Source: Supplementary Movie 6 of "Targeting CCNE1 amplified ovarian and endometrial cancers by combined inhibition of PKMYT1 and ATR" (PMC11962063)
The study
The authors test an inhibitor of the kinase PKMYT1 (RP-6306, lunresertib) and an inhibitor of the kinase ATR (RP-3500, camonsertib), alone and together, in cells with normal or high levels of cyclin E1 (gene CCNE1). Both kinases normally restrain CDK1, which drives entry into mitosis.

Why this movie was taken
It belongs to a live-imaging set comparing untreated, single-drug and two-drug conditions. The cells are FT282-hTERT TP53 R175H immortalised human fallopian tube cells overexpressing CCNE1, given 125 nM RP-6306 plus 25 nM RP-3500. The grey signal is a PCNA chromobody fused to TagRFP; bright puncta in the nucleus mark active DNA replication (S phase). Single panel, confocal, 20x objective, one field every 10 min for a stated 47 h. No clock or scale bar is visible in the supplied frames; acquisition was 1.244 µm per pixel, but the scale of this small file is unsure. Supplementary Movie 3 carries the same printed caption, probably by mistake; the file order points to Movie 6.

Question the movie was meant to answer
How do these cells progress through S phase and mitosis during treatment with both drugs?

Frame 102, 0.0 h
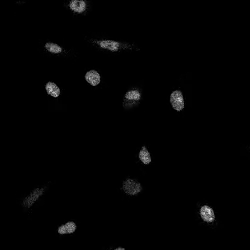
These fallopian tube epithelial cells carry a p53 mutation that weakens their G1 checkpoint, and their excess cyclin E1 drives CDK2, which in other work pushes cells into S phase early and strains replication forks. PKMYT1 normally holds cyclin B–CDK1 inactive by phosphorylating mainly Thr14, while ATR senses stressed forks, limits origin firing and restrains CDK1 through CHK1. In these same cells, PKMYT1 inhibition alone caused mitotic entry before replication ended (PMC9046089). The chromobody binds PCNA, the sliding clamp at replication sites, so puncta report S phase, and spread of signal through the cell reports nuclear envelope breakdown.

This frame is not the start: imaging began 14 h earlier, and each labelled hour equals about 0.70 h at the stated 10 min per field. I use labels to point to events and give durations in true hours.

Most cells are in interphase, with the chromobody held in well-bounded nuclei. Several nuclei are grainy, most clearly the one at the far lower right, which fits replication but does not stage them. The two dimmer cells have both recently rounded with dispersed signal, lobed and re-spread without a lasting pair of daughters, so they are probably dim because they are flattening after failed division. One nucleus is bilobed.

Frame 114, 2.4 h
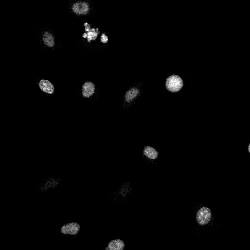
Two cells now part ways: one enters mitosis and the other dies. The cell at the right rounded up by 1.2 h, with a bright, off-centre nucleus still distinct inside it. The chromobody then evened out across the sphere by 1.4–1.8 h, so its nuclear envelope probably broke down as CDK1 activated. It is still round at 2.4 h, about half a true hour later. Because its nucleus lacked clear S-phase puncta just before rounding, I cannot say whether entry was premature.

The elongated cell first lost its sharp nuclear boundary, with signal filling the cytoplasm at 1.4–1.6 h. It then contracted into a blebbing mass and broke into fragments by 2.0 h, which suggests apoptosis. No smooth mitotic rounding preceded this in fields taken every 10 min, so it probably died from interphase, but one death cannot be pinned on the drugs.

The lower-right nucleus stays patchy, consistent with continuing replication. The dim round cell fades and elongates as a single body, as expected for a cell flattening after it left mitosis without dividing.

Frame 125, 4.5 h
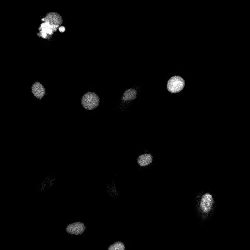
Cells are entering mitosis, but none has visibly finished. The right-hand cell has stayed round with dispersed PCNA chromobody since 1.4–1.8 h, about 2 true hours without anaphase. Rounded phases that could be followed in the untreated wild-type movie of this set lasted about 0.5–1.3 h, so this suggests a spindle-checkpoint arrest, perhaps from damaged or under-replicated chromosomes, though neither is visible here.

The central cell follows: it retracts around an off-centre nucleus at 3.2–3.4 h, and by 3.8 h the chromobody fills an even sphere, marking envelope breakdown. Its nucleus lacked clear replication puncta beforehand. The uppermost cell also rounds up around a ring-like nucleus at 3.8 h and evens by 4.5 h, a probable third entry partly hidden by apoptotic debris. The debris also drifts over the upper-left neighbour, whose nucleus shows dark, nucleolus-like holes.

The left-hand nucleus loses its coarse texture by about 4.1 h, consistent with finishing late S phase. The lower-right nucleus is still patchy as it narrows and signal appears around it. If it now enters mitosis, it would be the best candidate so far for premature entry.

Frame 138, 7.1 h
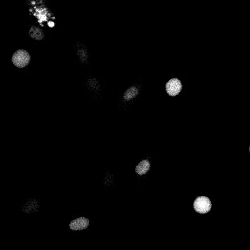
Mitotic outcomes now diverge. The central cell divides: its sphere gives way to two chromobody-bearing bodies joined by a thin, lumpy link at 4.9 h, about 50 min after envelope breakdown. The daughters spread and dim, probably because they flatten and the reporter thins out, so this cell satisfied its spindle checkpoint despite both drugs. I cannot tell whether the link is cytoplasm or includes trapped chromatin.

The lower-right cell is an even sphere by 4.9 h, within 10–20 min of showing a still-grainy nucleus, and stays round for the next 1.5 true hours. It is the strongest case yet for CDK1 activating before replication ends. The right-hand cell is still undivided after almost 4 h, which strengthens the case for arrest.

The left-hand nucleus condenses and brightens, and the cell is an even sphere by 6.1 h, about 1.5 h after S-phase texture faded. That suggests a shortened G2.

The uppermost cell spreads and dims under the debris by about 5.7 h, so it may have left mitosis after roughly an hour; no daughters are distinguishable there. The nucleus with dark holes that emerges beside the debris is its upper-left neighbour, still in interphase.

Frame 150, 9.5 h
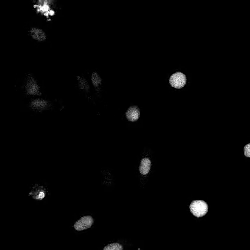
Cells under both drugs keep splitting into those that satisfy the spindle checkpoint and those that do not. The left-hand cell divides: it is a sphere until 7.9 h, is drawn out into two lumpy bodies joined by a bridge at 8.1 h, and has two joined lobes at 8.3 h. Its mitosis lasted about 1.3 true hours, long for these cells but successful. Its daughters shed or extend small chromobody-bearing blebs around 8.5–9.1 h, then flatten and dim by 9.5 h. Such blebbing can accompany mitotic exit, so it does not by itself show damage.

The right-hand and lower-right cells remain undivided spheres after about 5.5 h and 3 h. Their PCNA stays dispersed, consistent with sustained CDK1 activity and no nuclear reassembly.

The cell below the right-hand one rounds abruptly between 9.3 and 9.5 h, with a brighter off-centre region that is probably a still-intact nucleus, so it is likely entering mitosis. It showed no clear replication puncta beforehand.

The faint lower-left cell, one of those that had re-spread without daughters, contracts and forms a bright clump from 9.1 h. Nuclear contraction or early death could explain this.

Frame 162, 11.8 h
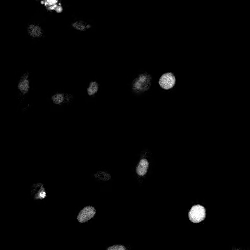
The cell that rounded by 9.5 h seems to be leaving its rounded state without a clear division. Its PCNA chromobody evens out by 9.7 h, gathers in a bright off-centre patch at 10.1–10.7 h, then spreads as the cell loosens after about 1.3 true hours, with only hazy, paired patches by 11.8 h. Failed mitotic exit could explain this. So could a switch back to interphase as CDK1 activity falls: in these cells treated with the PKMYT1 inhibitor alone, many toggled between mitosis and interphase instead of dividing (PMC9046089). An intact nucleus moving inside a rounded cell is also possible, so I hold my mitotic call loosely.

The right-hand and lower-right cells stay round with dispersed PCNA, now about 7 h and 5 h after rounding, so their arrest is holding. The right-hand one puts out a small bleb at 10.9 h and recovers.

Daughters of the two completed divisions move apart and form more compact, defined nuclei, consistent with nuclear re-import in G1; none shows convincing replication puncta. One daughter of the central cell migrates far upward and carries a small satellite, perhaps a micronucleus or nuclear lobe. The lower-left cell keeps its clump without fragmenting.

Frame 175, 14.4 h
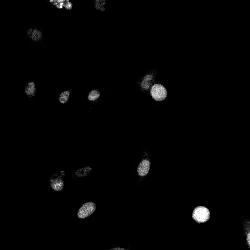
The mitotic arrest holds: the right-hand and lower-right cells remain undivided spheres with PCNA dispersed throughout, about 9 and 6.5 true hours after rounding. Each puts out a small bulge around 12.6–13.0 h and recovers, and neither rebuilds a nucleus, so cyclin B-CDK1 activity probably persists behind an unsatisfied spindle checkpoint.

The right-hand cell's neighbour, which rounded by 9.5 h, goes the other way. Its haze tightens into one crescent-like or bilobed body, and no two daughters separate. This favours nuclear reassembly after failed division, though two overlapping nuclei or a misshapen nucleus that never broke down remain possible.

The lower-left cell does not fragment. It moves, while its bright clump disperses into a rounder, patchy, nucleus-like body with a small satellite, so it is alive. The clump's identity is unclear.

Daughters of the completed divisions now have compact nuclei, one with dark, nucleolus-like holes, consistent with G1. None shows convincing replication puncta. The two brighter interphase nuclei below them stay evenly grainy, with no sign of mitotic entry.

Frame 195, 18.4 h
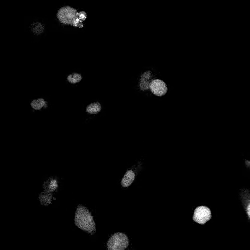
The combined treatment still pushes cells out of interphase. The lower of the two grainy nuclei keeps a sharp boundary through 16.8 h, is an irregular, larger body with a bright centre at 17.2 h, and by 17.4–17.6 h its PCNA chromobody is spread evenly. The labelled area then nearly doubles by 18.4 h. Envelope breakdown driven by CDK1 is the likely cause, but the cell is tapered rather than round. Incomplete mitotic rounding or pre-death leakage both remain possible. It showed no clear replication puncta beforehand, so premature entry is unproven. Its companion nucleus stays intact.

A large round cell returns at the top edge with the apoptotic debris attached, so it is probably the uppermost cell. A bright off-centre patch inside it at 17.2 h evens out by 17.6–17.8 h, as at other mitotic entries; this would be its second. A large cell at the bottom edge could also be mitotic, but its entry was out of view.

The right-hand and lower-right cells hold their arrest, about 12 and 9.5 true hours after rounding. The right-hand cell's neighbour remains two-lobed.

Daughter nuclei persist without convincing S-phase puncta, so they are probably still in G1. In the lower-left pair, the faint elongated nucleus contracts into a bright clump, of uncertain meaning.

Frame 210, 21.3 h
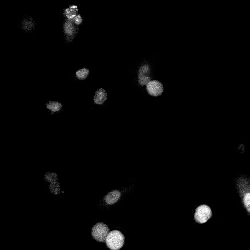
The lower of the two grainy cells resolves toward mitosis: its tapered body rounds up through 18.8–19.4 h and is a sphere with PCNA chromobody throughout by 19.9 h. Delayed rounding after probable envelope breakdown explains this better than pre-death leakage. It is still undivided at 21.3 h, nearly 3 true hours after its nuclear boundary was lost. The bottom-edge cell beside it turns irregular at 19.9–20.3 h, with a bright, structured core in dimmer haze, then becomes a brighter sphere. It may be rounding into mitosis, or have blebbed and re-rounded; overlap makes the two hard to separate.

The large cell at the top lengthens from 18.6 h and spreads by 19.4 h, about an hour after its signal evened, then gathers signal into one elongated, nucleus-like patch. No second daughter appears, so it probably left mitosis without dividing, although debris could hide one.

The right-hand and lower-right cells remain arrested, about 14 and 11.5 h after rounding. In the lower-left pair the clump disperses again, which argues against death.

The central cell's remaining daughter develops a brighter internal texture from about 20.1 h, near the noise but persistent, perhaps the first sign of clamp loading after G1. The other daughters stay even.

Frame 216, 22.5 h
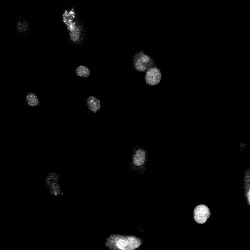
One daughter of the earlier divisions now looks likely to be in a new S phase. The central cell's remaining daughter, whose texture began to coarsen at about 20 h, carries bright internal PCNA foci at 21.5 h that shift but persist through 22.5 h, while the left-hand cell's two daughters stay more evenly grainy. This fits clamp loading after a G1 of about 10.5–11.5 true hours, though the foci are few and weaker than those seen in untreated wild-type cells of this set.

The bright bottom-edge cell leaves its spherical state: it deforms by 21.7 h, extends a process by 22.1 h and shows two bright lobes at 22.3 h. Cytokinesis, failed exit and blebbing before death all fit, and its dimmer neighbour overlaps it.

The right-hand cell's two-lobed neighbour abruptly compacts at 22.5 h, with haze around a still-distinct curved nucleus. It may be rounding for another mitosis, but could simply be retracting.

The right-hand and lower-right arrests persist, now about 15 and 12 h after rounding. The surviving grainy nucleus migrates upward intact, so motility continues in interphase.

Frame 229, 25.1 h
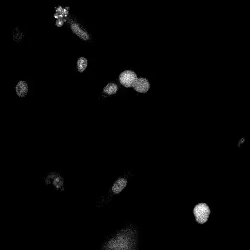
The right-hand cell's neighbour enters what is probably another mitosis. After 22.5 h its curved nucleus gives way to a compact, bright cell, uneven at 22.9 h, whose PCNA chromobody spreads evenly through a sphere by 23.3 h and stays so. It rounded by 9.5 h and never visibly divided, so it may be re-entering with a doubled genome, or toggling between mitosis and interphase as reported when PKMYT1 is inhibited in these cells (PMC9046089). Ploidy is not measured and the earlier event was uncertain.

The left-hand cell's daughters now become coarser: the uppermost from about 23.9 h, with a few bright foci, and the other from about 24.5 h. That is about 11 true hours after their birth and strengthens the case for S-phase entry. The central cell's daughter instead becomes smoother by 24.9 h, so it may be finishing replication.

The right-hand and lower-right cells remain undivided, about 16.5 and 14 h after rounding; the latter becomes slightly pear-shaped. At the bottom edge, a dim cell spreads while the bright body leaves view, so exit from mitosis is possible but untraceable. The top cell clears the debris as a single elongated nucleus, making a hidden daughter less likely.

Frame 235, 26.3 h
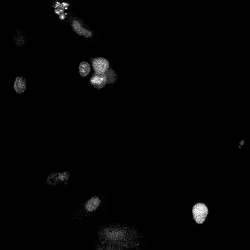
A third cell may be starting mitosis beside the two touching mitotic spheres. The central cell's daughter, next to them, loses its trailing edge and becomes more compact by 25.7 h, then touches the spheres. By 26.3 h a larger rounded body lies there, with bright PCNA signal on one side and a dimmer remainder. That fits a nucleus inside a rounding cell, about 15 true hours after its birth. Its replication texture had weakened only about an hour earlier, so a very short G2 or entry with some DNA uncopied both fit, though overlap could create the same asymmetry.

The brighter sphere bulges at 25.7 h and is round again by 26.1 h, so this was probably a transient bleb of a contractile cortex, not cytokinesis. Its dimmer partner, the long-arrested right-hand cell, fades abruptly at 26.3 h; lifting out of focus and membrane rupture both fit.

The uppermost daughter keeps bright internal structure while its nucleus becomes rounder, consistent with continuing S phase. The lower-right arrest reaches about 15 h. The bottom-edge cell spreads around a hazy, brighter core, perhaps a reforming nucleus.

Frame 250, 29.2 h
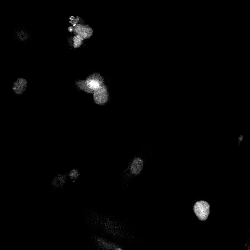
The third cell in the cluster has now entered mitosis. Its bright, off-centre nucleus at 26.3 h gives way to an even sphere of PCNA chromobody by 26.5 h, as expected when CDK1 dissolves the nuclear envelope. The three mitotic cells then jostle and overlap, with no clear division. The right-hand cell can be followed as a smooth body through 27.3 h, so its fading was probably loss of focus, and its arrest lasted at least 18 true hours. One cell of the cluster is tapered from 28.8 h, which could be early exit or deformation.

The uppermost daughter migrates away with bright foci through about 28.2 h, supporting replication. The left-hand cell's other daughter is clearly speckled around 27.4–28.4 h, probably in S phase.

At the bottom edge, two faint, elongated bodies now lie side by side where the two spheres were, which fits both cells having left mitosis and flattened without visible daughters.

By 29.2 h the elongated top cell contracts abruptly into a bright, lobed body, drawing in the attached debris and meeting what is probably the migrating daughter. Mitotic rounding, retraction or early death all fit.

The lower-right cell remains arrested after 17 h.

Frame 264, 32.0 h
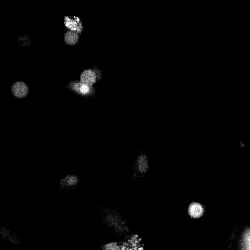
Two daughters with signs of replication now appear to enter mitosis soon afterwards. The left-hand daughter still carries a rim spot at 29.6–29.8 h, rounds around a bright off-centre nucleus at 30.8 h, and by 31.0 h its PCNA chromobody fills an even sphere, about 50 min after the spot and 16 true hours after its birth. Late S phase followed by a very short G2 fits, as does entry with DNA still uncopied.

At the top, the contracted pair resolves into two fates. One cell breaks into bright fragments from 29.8 h, indicating apoptosis, probably the elongated cell. A smooth sphere emerges beneath it by 31.0 h, probably the migrating daughter that had foci at 28 h, now mitotic.

The lower-right cell turns deeply lobed at 30.6 h, a bright core with attached blebs at 30.8 h, and a smaller sphere by 31.6 h. After 18 h of arrest it probably blebbed, or tried and failed to exit or cleave.

In the cluster, one tapered cell keeps a compact bright core that travels with it from 29.4 h, probably a nucleus rebuilt after exit without division, though overlap could mimic this. Another pushes out a process and re-rounds. Granular, apoptotic-looking material adjoins a bottom-edge cell.

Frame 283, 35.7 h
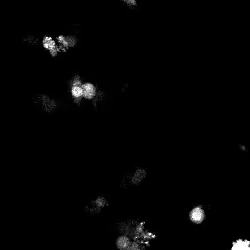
Mitoses started under both drugs are now ending without lasting division. The left-hand daughter stays spherical through 32.4 h, is lobed at 32.8 h, and at 33.0 h is drawn out into a larger body and an arm joined by a thin link, about 1.3 true hours after its signal evened. The parts then sit together as two lobes from 33.2 h and flatten into one elongated patch. Its mother separated by the same steps, so this cell probably began to cleave and its furrow regressed.

In the cluster, the mitotic spheres lose their outlines from 33.2 h. A dim patch moves away by 34.6 h, probably one cell flattening as CDK1 activity falls, while two bright rounded bodies remain with hazy extensions; one is the compact core of the tapered cell.

The smooth sphere at the top shrinks and dims beside granular fragments from 32.4 h, so it may be leaving mitosis or dying; a pale, smooth body persists there. The bright cell at the lower-right edge develops a scalloped, blebbing margin by 34.6 h, suggesting apoptosis.

The long-arrested lower-right cell remains undivided 21.5 h after rounding, now with a dimmer rim around a bright core; shrinkage or early nuclear reassembly could explain this.

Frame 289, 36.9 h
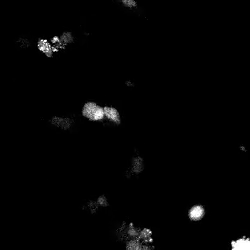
The clustered cells look less like mitotic spheres and more like cells that have left mitosis without a visible division. One of the two bright bodies lengthens into a sharply bounded oval by 36.5–36.7 h, with a fainter cell body beyond its end, and pulls away from its partner. That fits a rebuilt nucleus re-importing the PCNA chromobody in a cell that is crawling again. Its graininess is too weak to call S phase.

The partner still holds the compact bright core it has carried since about 29.4 h, and its dimmer haze gathers into a large rounded body by 36.7 h, with the core off-centre. By 36.9 h the core lies at one side and the two cells touch again. Other cells here looked the same just before their signal evened out, so this is probably a nucleus in a cell rounding for another mitosis, though an overlapping cell could mimic it.

The dim cell beside them remains one patch, so no second daughter emerges. The lower-right cell stays rounded about 22.5 true hours after it first rounded; its persistent core could mean condensation or nuclear reassembly. The apoptotic fragments persist.

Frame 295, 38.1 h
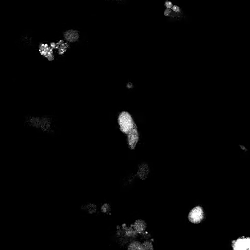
The larger cell of the central pair has probably gone back into mitosis. Its bright core narrows to a crescent against its partner at 37.1 h, then the PCNA chromobody is even across a sphere by 37.5–37.7 h, as in the earlier entries. Nuclear envelope breakdown as CDK1 reactivates explains this best, about 5.5 true hours after the compact core first appeared. Repeated entry without division fits the toggling between mitosis and interphase reported when PKMYT1 is inhibited in these cells (PMC9046089), but the crescent lies at the contact, so overlap is not excluded. The sphere lengthens into a smooth oval by 38.1 h, without a cleavage furrow, so anaphase is not established. Its partner becomes narrow and patchy, closer to a deformed interphase nucleus than a mitotic sphere, without convincing replication puncta.

Near the upper-left fragments, a smooth oval nucleus becomes clearer, so at least one cell there appears intact. Three rounded bodies in dim haze enter at the top edge by 37.9 h; they could be apoptotic bodies or lobes of one nucleus. The lower-right cell remains undivided about 23 h after rounding, though ongoing mitotic arrest is no longer certain.

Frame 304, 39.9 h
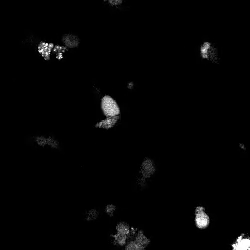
The larger cell of the central pair stays in what is probably mitosis, without dividing. Its chromobody remains even for about 1.7 true hours, and the labelled body is as large as the mitotic spheres seen earlier, well above most interphase nuclei. It is oval rather than round, and from 38.7 h a faint process extends beyond it, so incomplete rounding or a very large nucleus in a crawling cell cannot be excluded. Its narrower partner bends alongside as a patchy, deformed nucleus without convincing replication foci.

The three bodies from the top edge travel together with a dim haze trailing alongside, and do not scatter. A living cell with a fragmented, multi-lobed nucleus, as can follow failed mitosis, fits well; a cell carrying apoptotic bodies remains possible. Its history lies outside the field.

The lower-right cell stays compact until 39.3 h, then pushes out a dimmer lobe by 39.5 h that persists at 39.9 h. About 24.5 h after rounding, this could be a bleb, late exit or early death.

The faint left-hand cell, which had begun to cleave at 33 h, shows two adjoining patches at 39.9 h, possibly two nuclei after failed cytokinesis.

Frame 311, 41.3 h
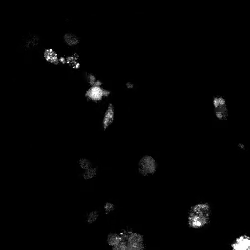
The larger cell of the central pair abruptly destabilises. It pushes out lobes from 40.3 h, about 2 true hours after its chromobody evened, turns angular by 40.7 h, then contracts into a bright core with attached blebs. Because the lobes carry the PCNA chromobody, the whole cell was filled with it, as in mitosis. Blebbing at mitotic exit around a reforming nucleus and apoptotic contraction both fit; no fragments detach. Its narrow partner keeps a defined shape.

The lower-right cell, about 25 h after rounding, loses its single core and becomes coarsely mottled from 40.5 h, while faint haze briefly spreads beside it at 40.5–40.7 h. Many unequal, micronucleus-like bodies in a re-spreading cell, as after slippage from mitosis, fit this best; early death remains possible.

The multi-lobed right-hand cell crawls rapidly with its bodies rearranging inside shared haze, supporting a living multinucleated cell. The faint left-hand cell also migrates, its two patches again distinct by 41.3 h, strengthening binucleation. The dim cell below centre, the surviving grainy one, loses its separate haze and becomes a larger, rounder, even body by 41.1 h, so it is probably entering mitosis.

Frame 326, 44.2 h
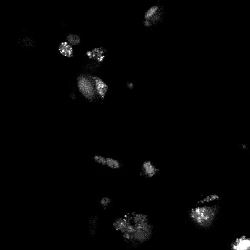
The large central cell survives its contraction. It withdraws its blebs into a compact bright core with dim haze around it by 41.7 h, then enlarges and dims from 42.5 h, leaving one broad oval at 44.2 h rather than fragments or daughters. Blebbing, re-spreading and reassembly of a single nucleus after mitosis without division fit best, probably as CDK1 activity falls about 3 true hours after entry. Its grainy partner keeps its shape, pressed alongside.

The cell below centre stays a smooth, even sphere through 43.1 h, then puts out blebs on two sides at 43.4–43.6 h and contracts, about 1.5 h after rounding, without clear division. Blebbing mitotic exit or death in mitosis both fit.

The faint left-hand cell's two patches sharpen and travel together, strengthening binucleation. At the bottom edge, a large body comes into fuller view with several lobes and dark gaps, suggesting a multilobed or multinucleated cell, though overlapping cells remain possible.

The lower-right cell separates into a mottled arc and a larger clumped body within widening haze from 42.7 h, consistent with a re-spreading cell that holds fragmented nuclei, or with slow breakdown.

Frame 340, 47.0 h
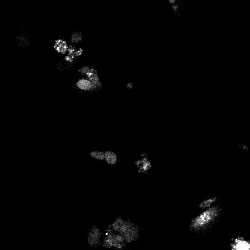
The cells end the movie mostly as survivors of mitosis without lasting division, while some die. The cell below centre stays compact until 44.6 h, then by 45.2 h its PCNA chromobody breaks into granules around a bright streak, and it remains a granular cluster. Coming soon after a rounded phase, this fits death after failed mitosis, although micronuclei could look similar.

The large central cell's broad oval tightens into a brighter, sharply bounded body by 46.6 h, which fits nuclear re-import after mitotic exit. Its partner, now in uneven lobes, curves around it.

The lower-right cell elongates with hazy, tapered ends from 46.0 h, making slow breakdown less likely; it probably slipped out of mitosis about 25 true hours after entering it and spread with abnormal nuclei. The left-hand daughter that began to cleave keeps two distinct bodies in one cell, and the bottom cell stays multilobed.

Overall, both drugs accompany prolonged or repeated mitoses, few clear divisions, misshapen nuclei and some deaths. Entry with DNA still uncopied remains plausible but unproven, and single-drug comparisons lie outside this movie.

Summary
Times are labels from the first noted frame, 14 h into imaging; durations are true hours, about 0.70 per labelled hour. Cyclin E1–CDK2 drives these p53-mutant cells into replication, while PKMYT1 and ATR normally delay CDK1 until the genome is copied. With both inhibited, cells entered mitosis throughout, seen as the PCNA chromobody spreading from the nucleus through a rounded cell. Two divided visibly in the noted period, the central cell at 4.9 h and the left-hand cell at 8.1 h, after about 0.8 and 1.3 h in mitosis. Others arrested: the right-hand cell for at least 18 h, until clustering obscured it, and the lower-right cell for 18 h before it first blebbed and about 25 h before it spread. That suggests an unsatisfied spindle checkpoint holding CDK1 active. Daughters of the early divisions rebuilt nuclei, some showed probable replication foci from about 20 h, roughly 11 h after birth, then three probably entered mitosis at 26.5–31.0 h. One of these began to cleave at 33 h and ended binucleate. Several cells left mitosis undivided, and some probably entered it again. A few fragmented in probable apoptosis (from 1.6 h and 29.8 h).

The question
The movie answers this partly. Mitotic progress is clear: entry is common, duration ranges from under an hour to about a day, and lasting division is rare. In the untreated wild-type movie of this set, seven traceable rounded phases lasted 0.5–1.3 h. The frames at 11.8 and 25.1 h show the persistent spheres, and 47.0 h shows the paired, lobed and granular end states. S-phase progress is less clear, because foci are weaker here than in untreated cells. The best links are the lower-right nucleus, still grainy 10–20 min before it became an even sphere at 4.9 h, and the left-hand daughter, which lost a rim spot about 50 min before its sphere at 31.0 h. Both fit premature entry or a very short G2; neither proves it. The same cells skipped G2 and toggled between mitosis and interphase with PKMYT1 inhibition alone (PMC9046089). Attribution to each drug needs the comparison movies.

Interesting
1. Division success fell with time. At least four cells divided in the first 6 h of imaging, before the noted period; most later mitoses, including the daughters', gave no lasting division. Damage may be inherited, or treatment during S phase may matter most. I am moderately unsure, since few cells and overlap limit this. Chromatin and DNA-damage markers, with drug added at known cell-cycle stages, would test it.

2. The lower-right cell stayed compact for about 25 h, then spread with patchy, micronucleus-like contents by 47.0 h. It may have slipped out of mitosis as cyclin B slowly fell. The first 18 h of arrest are fairly certain, slippage less so. Live cyclin B and histone reporters would show it, and MPS1 inhibition would test checkpoint dependence.

3. Some cells seem to enter mitosis repeatedly without dividing: the uppermost cell (4.5 and 17.6 h), the right-hand cell's neighbour (9.7 and 23.3 h) and a clustered cell (37.5 h, after earlier exit). CDK1 may oscillate without completing mitosis, or cells may become polyploid. Crowding and debris make the links uncertain; a CDK1 activity sensor with histone and lamin markers would distinguish them.

